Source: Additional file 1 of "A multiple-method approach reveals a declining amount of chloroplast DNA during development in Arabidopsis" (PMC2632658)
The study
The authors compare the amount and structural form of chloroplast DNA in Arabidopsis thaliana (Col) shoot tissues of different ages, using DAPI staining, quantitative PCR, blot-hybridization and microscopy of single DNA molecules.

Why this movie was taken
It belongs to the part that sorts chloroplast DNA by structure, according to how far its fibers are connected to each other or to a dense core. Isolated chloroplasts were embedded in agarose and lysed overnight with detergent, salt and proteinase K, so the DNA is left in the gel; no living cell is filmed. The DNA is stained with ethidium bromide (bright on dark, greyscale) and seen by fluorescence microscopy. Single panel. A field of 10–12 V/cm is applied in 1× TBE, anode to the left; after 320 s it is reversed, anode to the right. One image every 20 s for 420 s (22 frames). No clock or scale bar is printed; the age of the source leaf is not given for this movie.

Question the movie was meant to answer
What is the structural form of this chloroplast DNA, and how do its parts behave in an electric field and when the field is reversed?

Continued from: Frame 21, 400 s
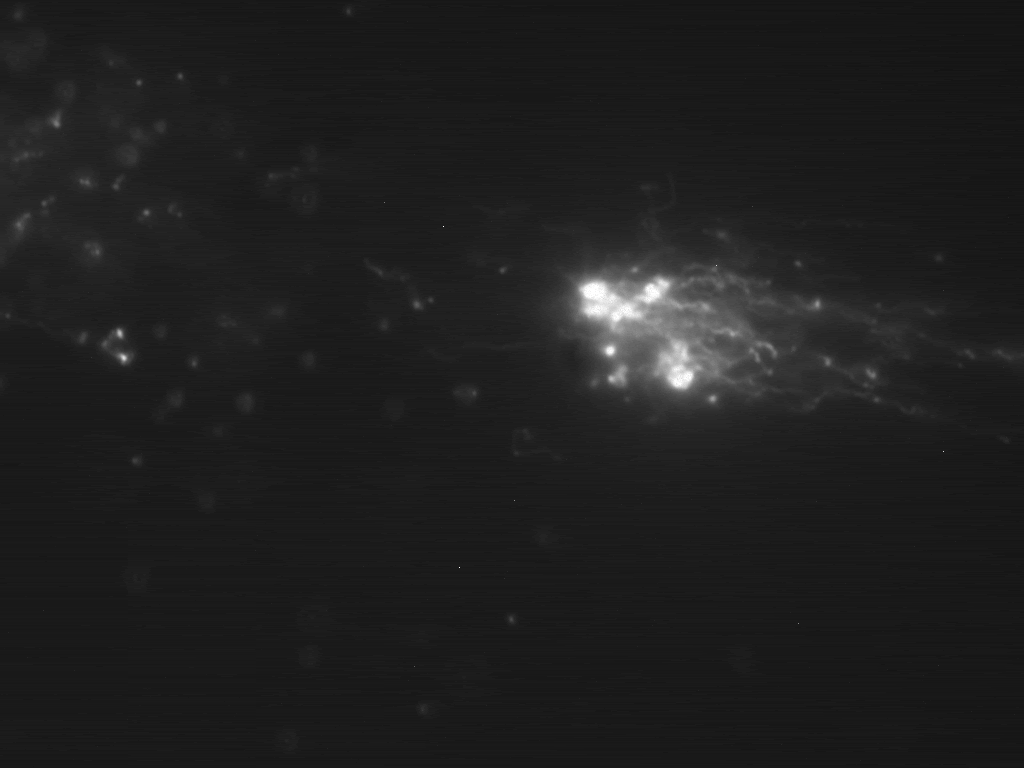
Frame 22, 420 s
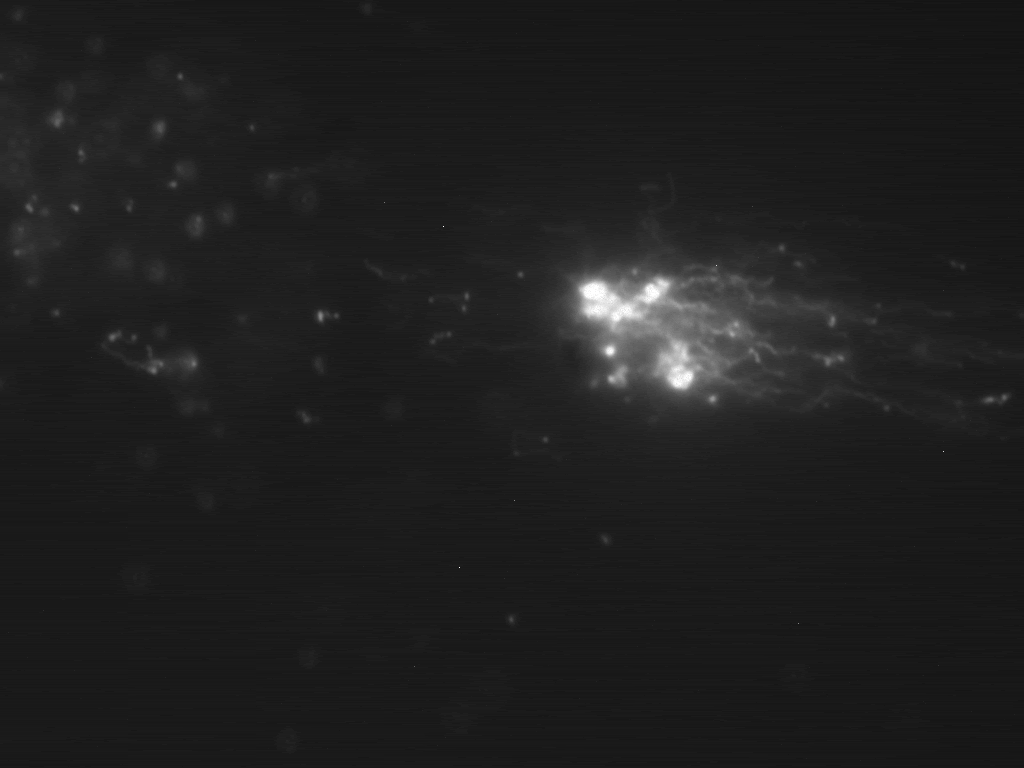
The chloroplast DNA keeps sorting itself by attachment as the field holds its new direction. The core's lumps stay in place. One strand that was hooked at 400 s looks straighter while its neighbour keeps its hook, and the far ends have faded, as expected when coiled slack is drawn along held fibers at different rates. A bright clump among the outer strands has gone from its 400 s place, and a similar one now lies near the edge of the view, so some leading clumps are probably free molecules.

The large beaded cluster has now caught on the gel. Its bend keeps its 400 s position, the trailing thread is no longer visible, and one arm lengthens toward the anode. I called it folded or branched; a linear molecule hooked around agarose fits better, though a short side stub leaves branching possible. Beside the core, the hairpin's turns also hold while its upper arm straightens toward the anode, and the far bead still keeps its place. Most other returning molecules are compact spots, much as at 400 s.

Overall, this DNA is probably a connected core bearing many long fibers, with a substantial free fraction. The movie cannot show whether the core is one complex or several clumped together, nor what joins it.

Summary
Lysed chloroplasts leave their DNA in agarose. The field pulls on all of it, and attachments and gel snags decide what moves. At 0 s the DNA formed a dense lobed core with looped fibers and a halo of spots. From 20 s DNA was drawn anodeward from the core. By 100 s a plume of spots and beaded strings had separated from the remaining lumps, mesh and field-aligned fibers. The plume was leaving the view by 200 s. The held fibers had largely stopped lengthening by 260 s, consistent with pull balanced by restraint, and this state lasted until 320 s.

After reversal, the brush and the loops on the opposite flank had lost their form by 340 s, and beaded strands reached toward the new anode. These straightened and lengthened to the edge of the view by 400–420 s, while the lumps stayed in place. Some free molecules returned from the old anode side. Some DNA was held outside the core: a hairpin and a far bead kept their fixed points while their arms changed sides, and one faint fiber kept its old path.

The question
The movie answers this partly. It clearly shows a core that stays put, many restrained fibers that extend from it, and a substantial mobile fraction. The frames at 100 and 200 s separate mobile from held DNA. Those at 320, 340 and 420 s show the held fibers changing sides around the same core, which is the strongest evidence for tethering. This fits a connected core-and-fiber complex accompanied by separate molecules.

It does not show whether the core is one complex or several clumped together, what joins the fibers, or whether individual molecules are linear, circular or branched. Some stalled DNA is probably snagged on agarose, since fixed points far from the core also survived reversal, and 20 s intervals prevent tracing each fiber.

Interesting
The core's lumps resist pulling in both directions. DNA between them thinned mainly in the first 80–100 s, then hardly changed until 320 s; after reversal it brightened as fibers swung across, then faded again, with some bleaching likely. The lumps could contain recombination-linked DNA, residual protein, trapped circles or tangles. I am confident of the persistence but not of the cause. Harsher proteinase treatment, then rare-cutting enzymes or topoisomerase, would help distinguish these.

The loops on the original cathode-side flank kept their shape for minutes, then lost it within 20 s of reversal as beaded strands crossed that region. They were therefore flexible and could be joined to the core at one or both ends, or partly threaded by agarose. My confidence in double attachment is low. Faster imaging through several reversals at different angles, plus single-cut digestion, could test it.

Some fibers extend far from the core and seem to unspool stored slack, so they may be longer than one genome. In other work much plastid DNA is linear or branched and larger than the genome (PMC4624840), but without a scale bar this is a guess here. Calibrated lengths compared with DNA standards, and labelled probes showing repeated genome sequences along single fibers, would test it; gentler lysis would show whether breakage made the free DNA.

